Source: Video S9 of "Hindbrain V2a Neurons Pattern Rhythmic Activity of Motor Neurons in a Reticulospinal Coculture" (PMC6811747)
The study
The authors purify two excitatory mouse neuron types by cell sorting, HB9:GFP+ spinal motor neurons made from embryonic stem cells and Chx10:CFP+ hindbrain V2a neurons from E12.5 embryos, grow them alone or together on a layer of cortical astrocytes, and record their spontaneous activity.

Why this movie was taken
It is the washout step of a drug test on one coculture, filmed before, during and after 40 µM CNQX, an AMPA receptor blocker. Here the drug has been removed by five half-volume changes of saline, followed by 5 min of equilibration. Single greyscale widefield view of the calcium dye Rhodamine3 (Rhod-3 AM; brighter when calcium rises), at room temperature. Green boxes outline measured HB9+ neurons, the cyan box a Chx10+ neuron. Each pixel's minimum over the recording was subtracted and contrast adjusted. The movie covers 10–40 s of an 80 s recording in 301 frames, so about 0.1 s per frame (calculated). No clock or scale bar is visible in the two frames seen.

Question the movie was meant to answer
After the blocker is washed out, what spontaneous calcium activity, if any, do the outlined neurons show, and how is its timing related between cells?

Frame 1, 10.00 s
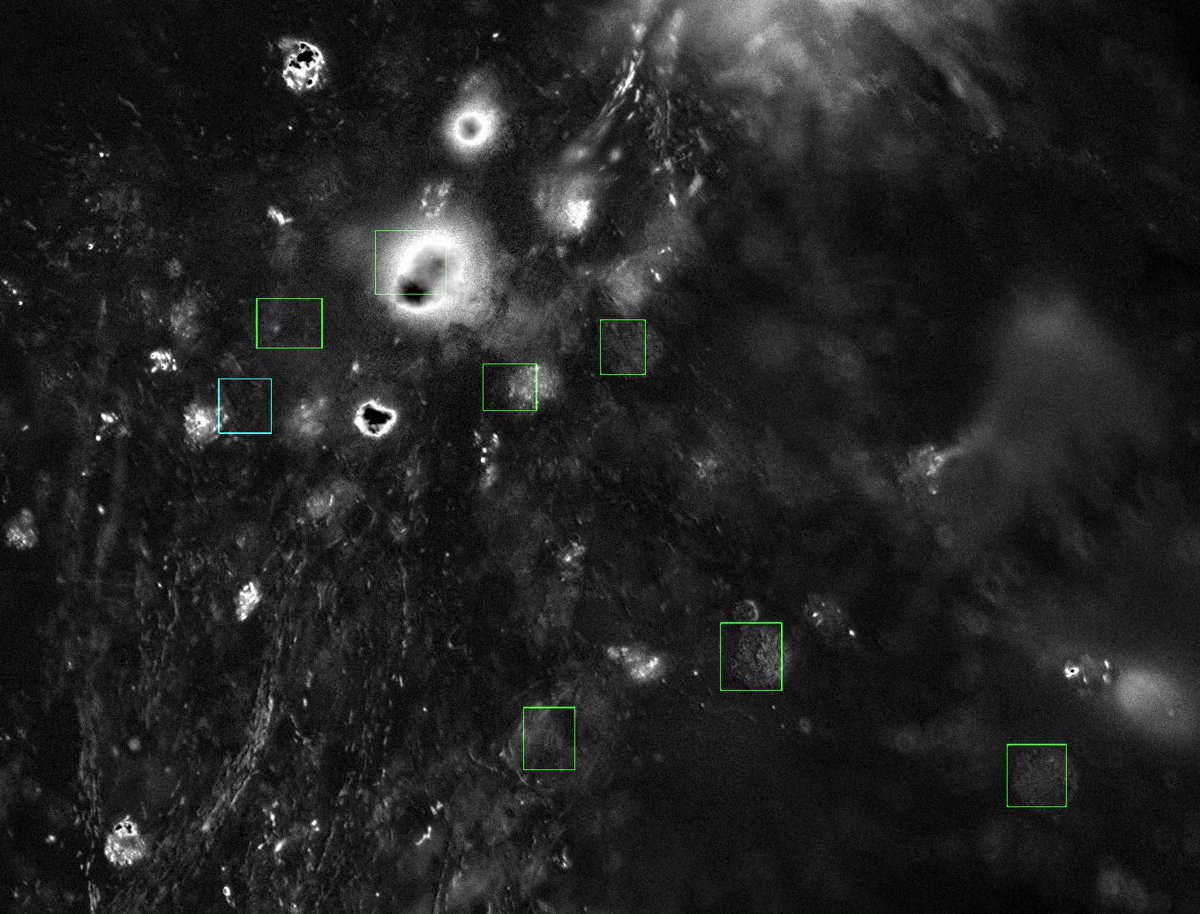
This coculture is a small excitatory network: HB9+ spinal motor neurons and Chx10+ hindbrain V2a neurons growing on cortical astrocytes, which support their survival and synapse formation. Both types release glutamate. When one neuron fires, its terminals open AMPA receptors on its partners, and if enough inputs coincide the partners fire too. Spikes open voltage-gated calcium channels, so Rhod-3 brightens in the soma within a fraction of a second and fades over seconds as calcium is pumped out. With recurrent excitation, such networks typically burst together. CNQX blocks the AMPA link; this recording asks whether activity, and its timing between cells, is present once the drug has been diluted away.

At this moment the seven HB9+ neurons and the single Chx10+ neuron give no sign of a shared burst. Most boxed somata, including the Chx10+ one, sit barely above their own minimum, as expected of neurons at or near resting calcium between events. The intensely bright rounded bodies, one overlapping an HB9+ box, are probably dead or dye-overloaded cells, and since each pixel's minimum was subtracted, their glow reflects drift or bleaching as easily as calcium. The streaks are probably neurite bundles. One frame cannot distinguish a quiet interval from a silent network.

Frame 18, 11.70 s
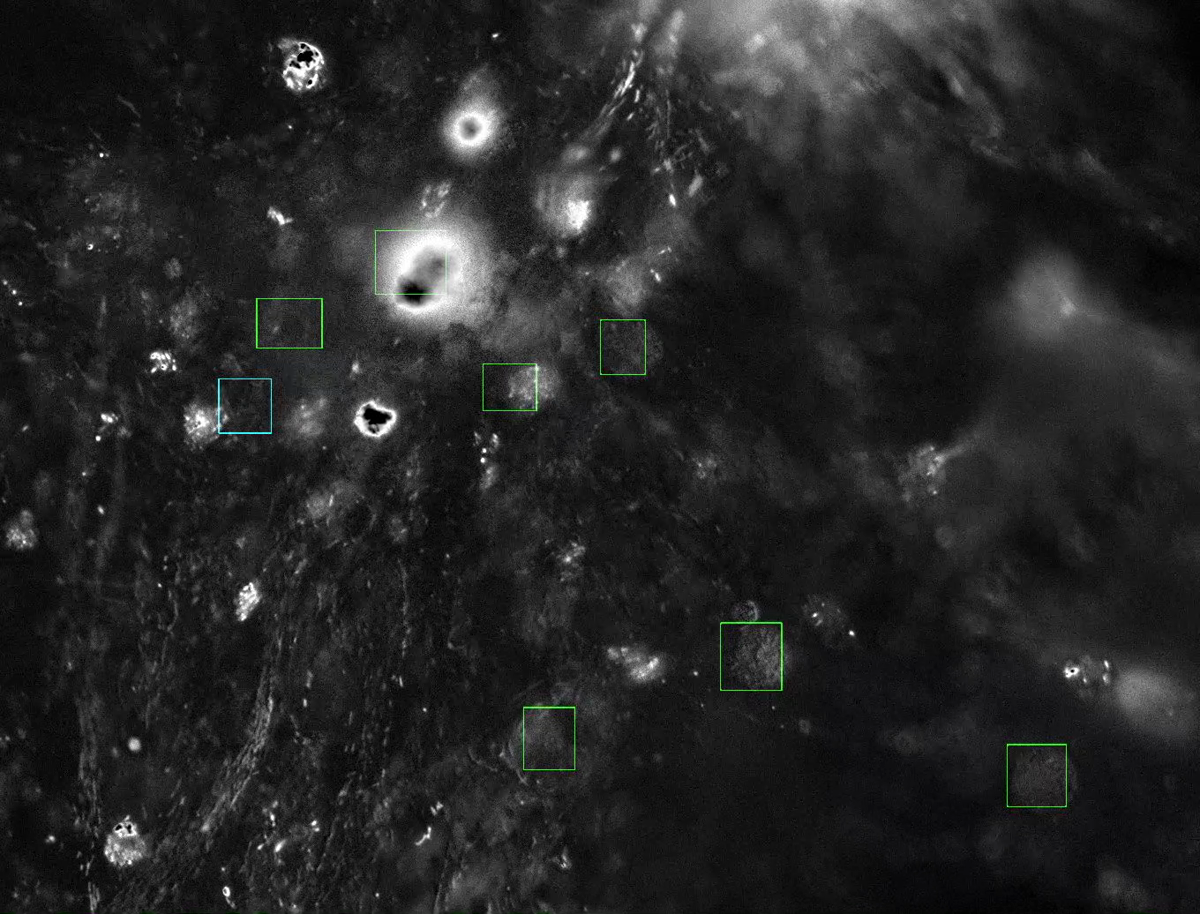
The measured neurons stay quiet until the very end of these 1.7 s. Rhod-3 in the seven HB9+ somata and the Chx10+ soma is flat up to 11.6 s; in the last frame it edges up by roughly 5–10% in several boxes, including the Chx10+ one. That could be the first calcium entry of a shared event, since a synaptically driven burst should raise several somata within a few tenths of a second, but one frame is too little to tell. The quiet before it is normal between bursts and does not show that the AMPA link is still blocked.

The one steady change lies outside the boxes, in the broad, hazy structure among the cells on the sparse side of the culture. Its rounded tip brightens gradually, signal extends along a band leading away from it, and a small bright spot appears at the tip by the end. Rhod-3 AM also loads astrocytes, whose calcium rises slowly through release from internal stores and can spread along their processes, so this is possibly a glial calcium wave. The shape also shifts and sharpens, so unattached material drifting through focus is an equally good explanation.

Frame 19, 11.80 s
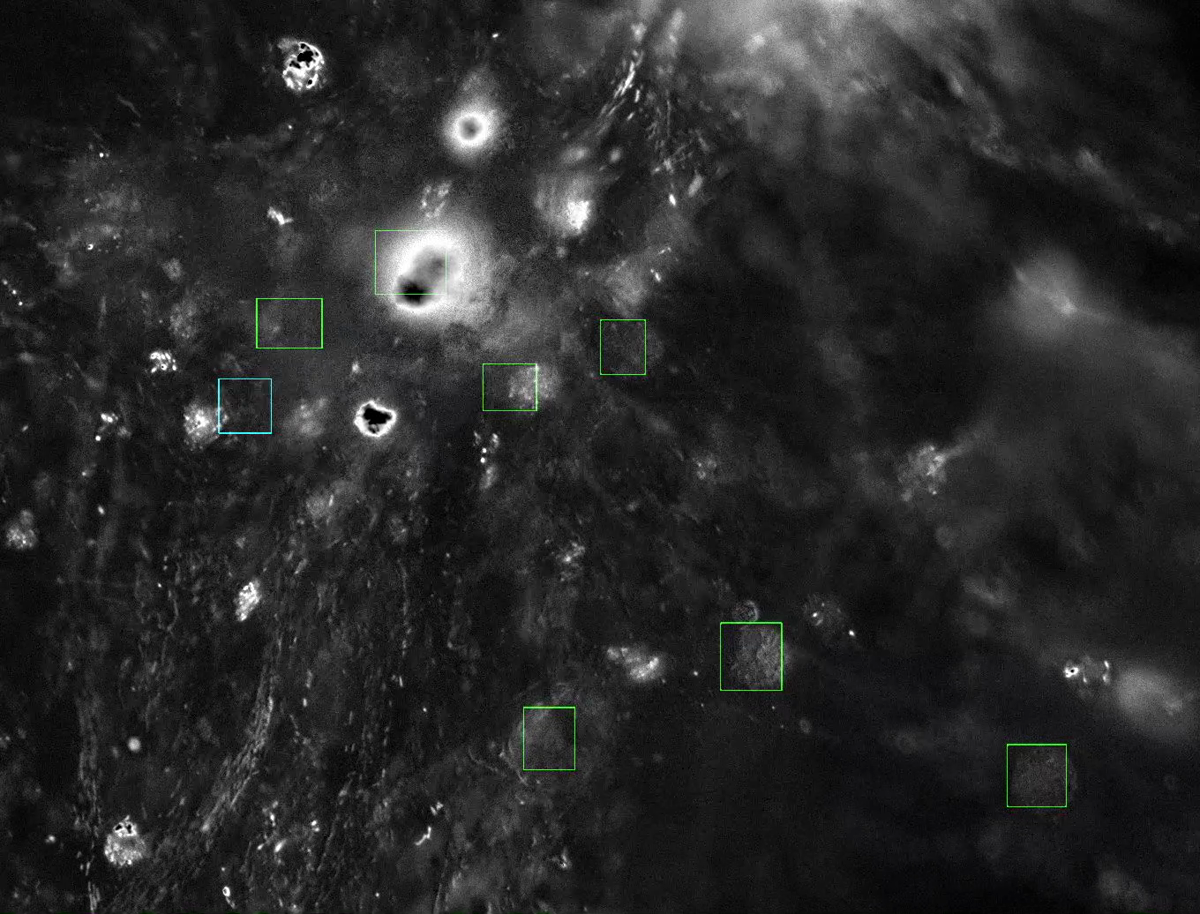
The network fires a shared event, and the measured neurons take part. Within a single 0.1 s frame Rhod-3 rises in all eight outlined cells: by about a third above its resting level at the HB9+ neuron nearest the Chx10+ neuron and at the one beside the dark-centred body, by about 15–20% at the Chx10+ neuron and three other HB9+ neurons, and by only 3–5% at the two remaining HB9+ neurons. Fine processes across the sparse side and the patch beyond the Chx10+ neuron rise in the same frame, and a thin streak sharpens across the sparse-side rounded body.

A rise this quick in well-separated places is too fast for a calcium wave creeping through astrocytes. It fits spikes crossing the neurite mesh and opening voltage-gated calcium channels in neurites and somata together. A lamp fluctuation is unlikely, because some cell-free ground on the sparse side hardly changes. Widefield haze from active neurites above or below a soma probably adds to some box signals, so the sizes are less certain than the shared timing. No order between HB9+ and Chx10+ cells can be resolved at one frame per 0.1 s. If this is a burst, all should now fade over seconds.

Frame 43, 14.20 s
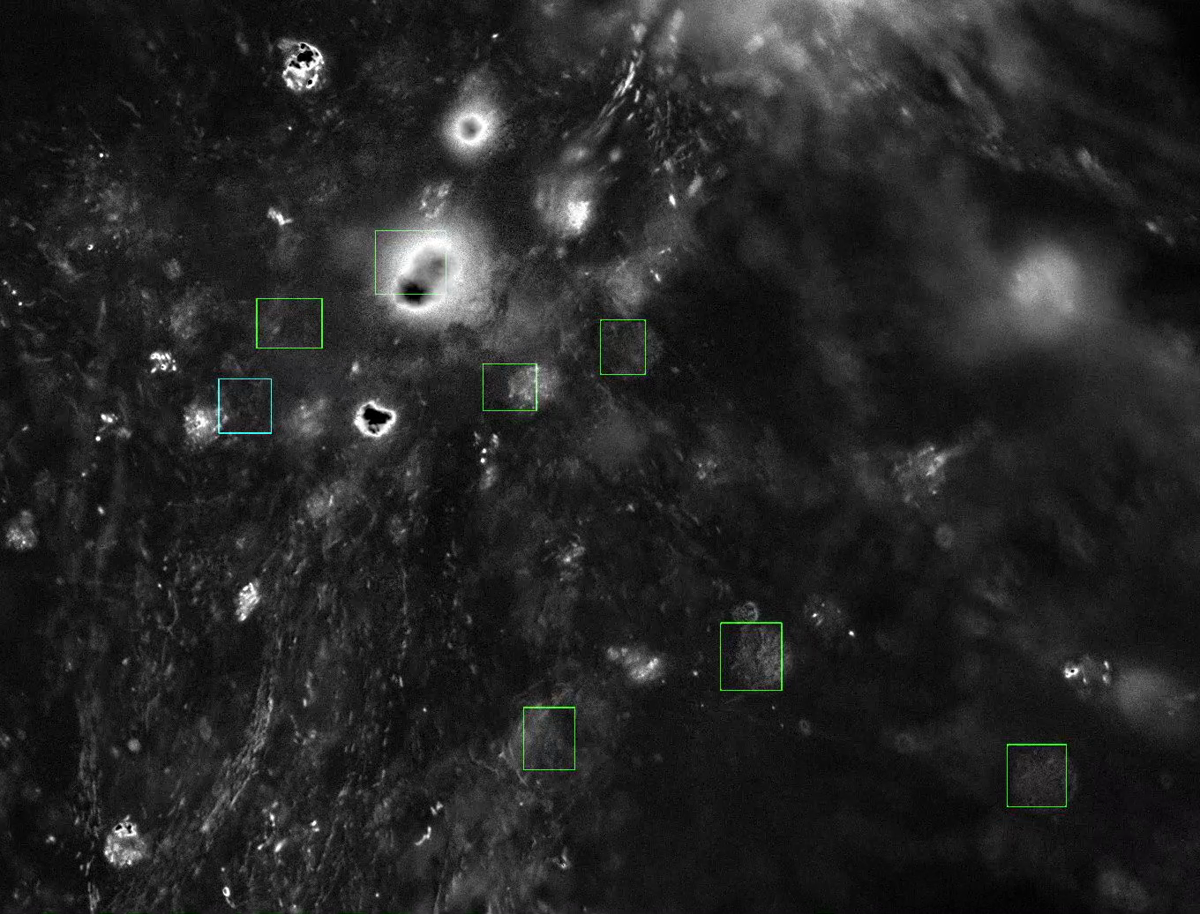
The measured neurons complete a synchronous burst and recover. Rhod-3 in all seven HB9+ boxes and the Chx10+ box peaks between 12.1 and 12.5 s, and most lose half the rise by 13.2–13.5 s. The peak is about 60% above rest at the HB9+ neuron nearest the Chx10+ neuron, about a third at the Chx10+ neuron, and only 6% at the isolated HB9+ neuron far out on the sparse side. Half-rise times agree to within one frame, so no cell can be called the leader. The Chx10+ signal peaks and clears last, near 13.9 s, perhaps from longer firing, slower calcium removal or haze from its neurite-rich surroundings. Fast spread across separated cells with decay over about a second fits spikes recruited through recurrent excitation, then calcium cleared by pumps and exchangers. This is coordinated activity after washout, although blocker-free transmission is inferred, not measured.

On a slower schedule, the hazy structure on the sparse side resolves into a rounded body that keeps brightening in place after the burst has faded, and signal starts to move out from it along an arm. This suits an astrocyte releasing stored calcium. The streak across it rose and faded with the burst, so it is more probably a neurite or thin neuron lying over the glial body.

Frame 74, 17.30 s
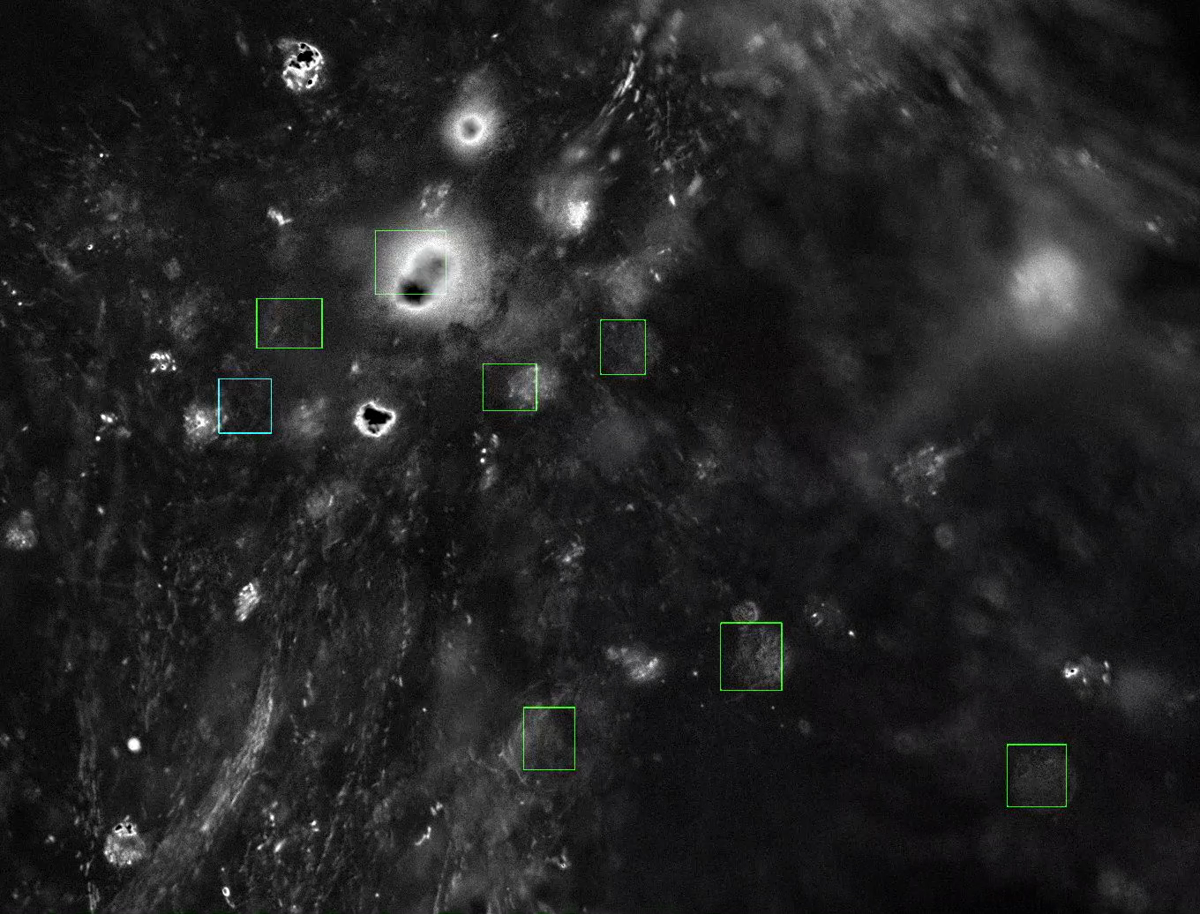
Slow calcium signalling, probably in the astrocyte layer, now dominates, while the measured neurons rest after their shared burst: none of the seven HB9+ somata or the Chx10+ soma shows a new transient over these 3.1 s. The rounded body on the sparse side stays in place and peaks near 16 s as a diffuse arm lengthens away from it over about 2 s, nearer parts brightening before farther ones. An advancing front from a fixed body, with nearby structures also holding position, makes drifting material less likely and fits calcium released from internal stores spreading along a process.

On the dense side, a broad band along the fibre bundle brightens gradually over the last seconds. A small round profile beside it behaves differently: it jumps in brightness within about 0.2 s near 15.2, 16.2 and 16.9 s, with partial decay between. That step-and-decay pattern looks more like single spike-driven transients in one small cell or varicosity than a wave, and no measured neuron follows it, so it may fire independently of the network. Meanwhile the large glow at the culture's upper edge dims. The staggered, seconds-long changes suggest separate glial events rather than another synchronous burst.

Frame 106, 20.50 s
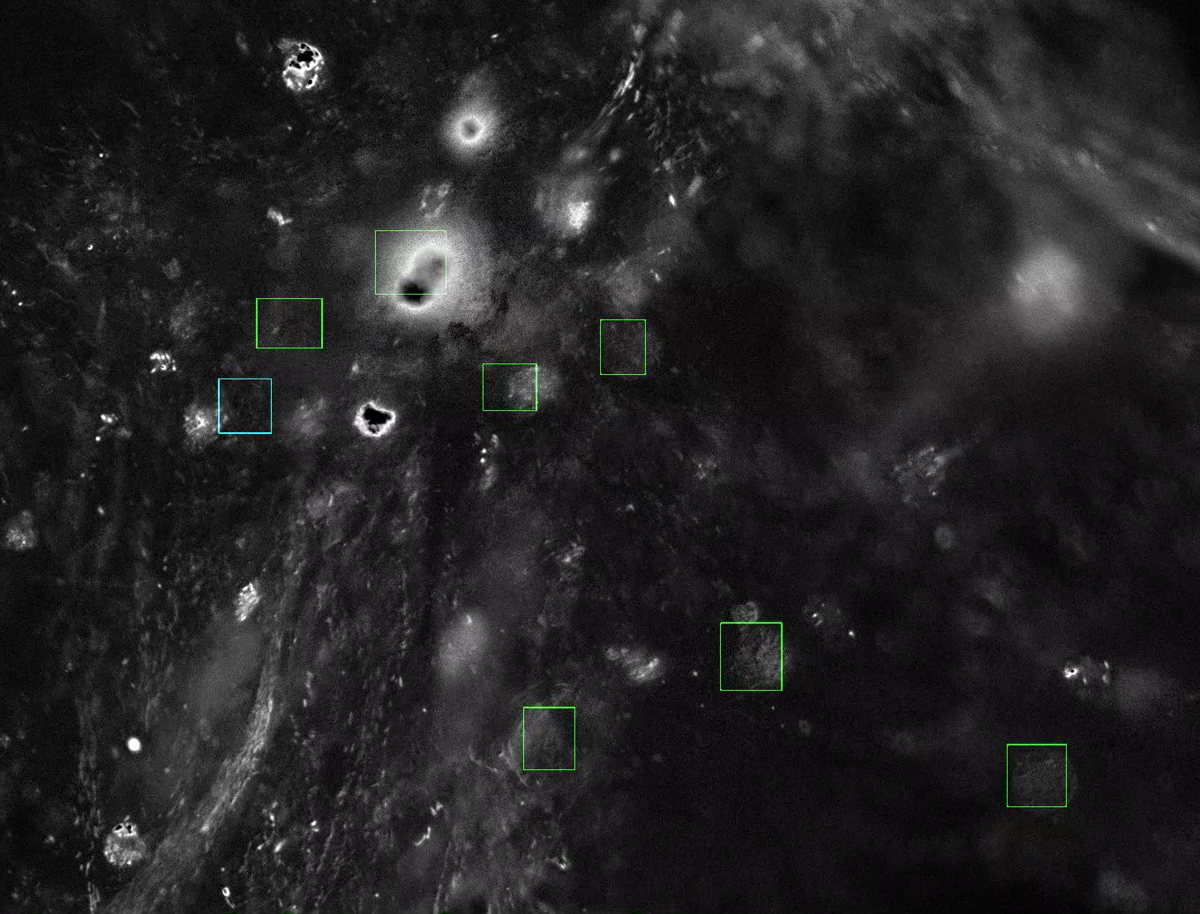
Slow calcium signalling, probably glial, now recruits further cells on the dense side, while the measured neurons remain at rest: none of the seven HB9+ somata or the Chx10+ soma rises above flicker. An out-of-focus oval body near the lowest dense-side HB9+ neuron brightens over about 1.5 s, then levels off. Fainter signal spreads from it along a broad band parallel to the fibres. A rise this slow, with a plateau, suits store release in an astrocyte beneath the neurons better than a spike-driven transient, though an unboxed neuron firing repeatedly is possible.

Brightening also extends up the fibre bundle, and a diffuse patch beside it rises more gradually. Meanwhile the sparse-side body and its arm dim slightly, as expected if calcium is being pumped back into stores, and a band at the culture's upper edge brightens. These staggered timings suggest local waves rather than one synaptic burst. Neighbouring glial activity has not visibly driven the measured neurons to fire.

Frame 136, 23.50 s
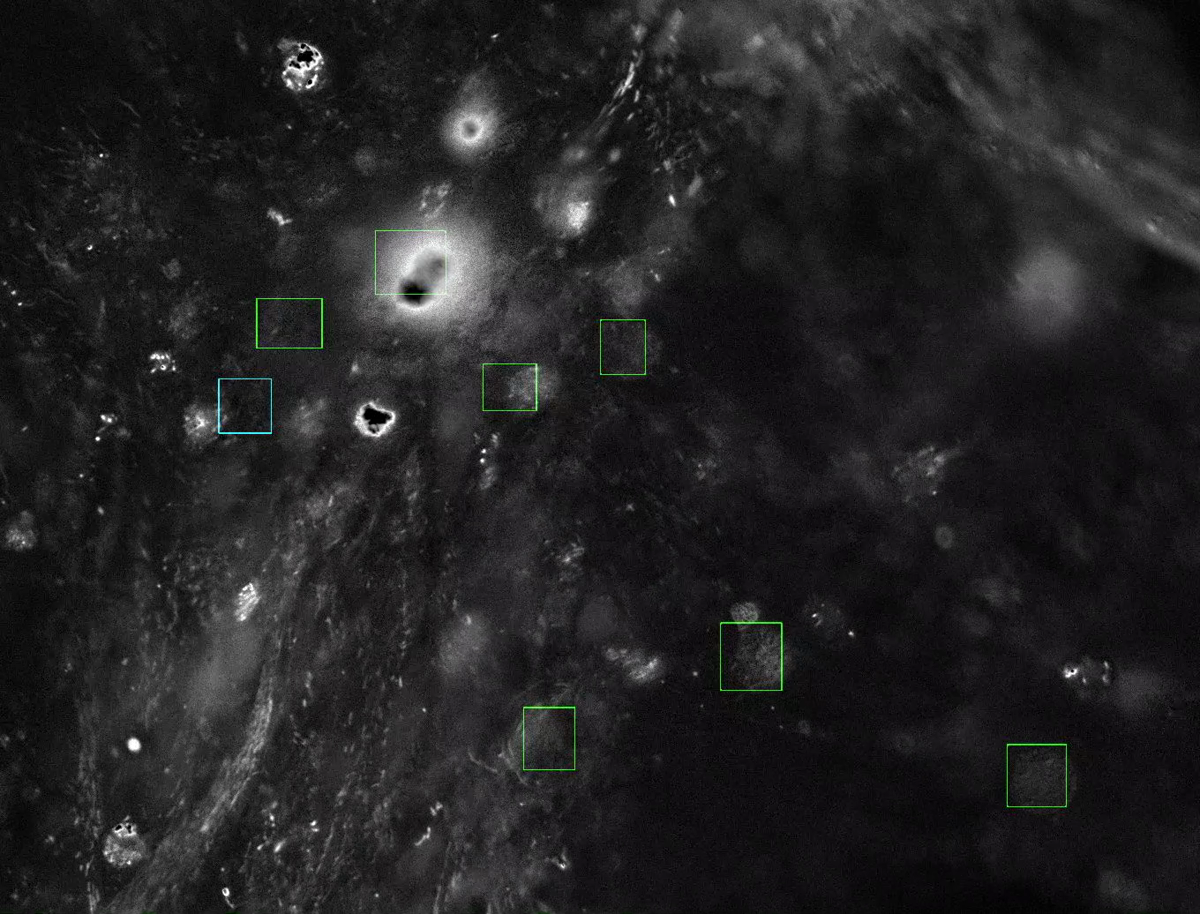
The slow, probably glial, calcium signals change hands: older ones recover while new ones start around the neurons. The oval body near the lowest dense-side HB9+ neuron fades gradually over 3 s, and the sparse-side rounded body dims as its arm nearly disappears. Decay over seconds fits calcium being pumped back into stores and out across the membrane, and strengthens the reading of these as local events, each on its own schedule.

From about 22.2 s the glow around the uppermost HB9+ neuron strengthens and lifts its box by about a fifth by 23.5 s. The rise takes more than a second and extends into the surroundings, so it is more probably an astrocyte beneath or beside the neuron than somatic firing. Two further soft-edged patches follow: one between the dark-centred body and the neighbouring HB9+ neuron from about 22.8 s, which gains most of its signal in half a second, and a slower one below the Chx10+ neuron from about 22.9 s. Their staggered starts suggest a local glial sequence, though the quicker patch could be an out-of-focus neuron. The other six HB9+ somata and the Chx10+ soma show no shared transient, so this is not a synaptic burst.

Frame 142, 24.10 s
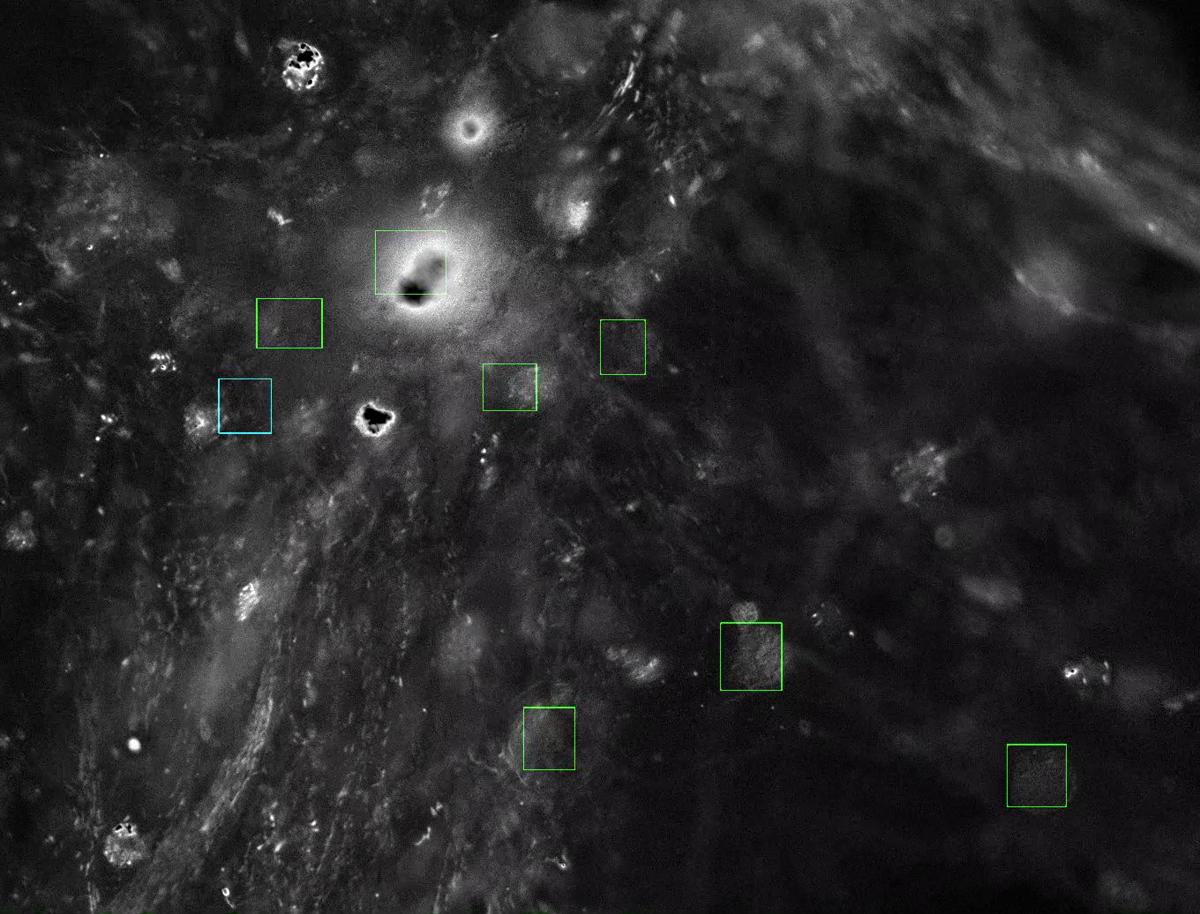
The network fires again, and the measured neurons fire with it. Rhod-3 starts to climb at 23.7–23.9 s in all seven HB9+ boxes and the Chx10+ box and reaches half its rise between about 23.9 and 24.1 s, about 12 s after the burst at 11.8 s. By 24.1 s the gain is about 45% at the HB9+ neuron nearest the Chx10+ neuron, about a quarter at the Chx10+ neuron and at the HB9+ neuron at the edge of the sparse side, and 5–7% in the two weakest HB9+ cells. The spread of half-rise times, about 0.2 s, is close to the frame interval, and the Chx10+ neuron neither clearly leads nor lags.

The patch beyond the Chx10+ neuron, tissue along the upper edge and fine processes crossing the sparse side rise together with the cells, while cell-free ground there changes little. That is too fast and far-reaching for an astrocyte wave and fits recurrent excitation spreading spikes through the mesh. The HB9+ neurons at the sparse edge and nearest the Chx10+ neuron brighten more than their immediate surroundings, so their signal is not only haze; around the Chx10+ soma neurites brighten more than the box, leaving its own share less certain.

The thin streak across the sparse-side rounded body returns with this rise, supporting a neurite rather than part of the astrocyte.

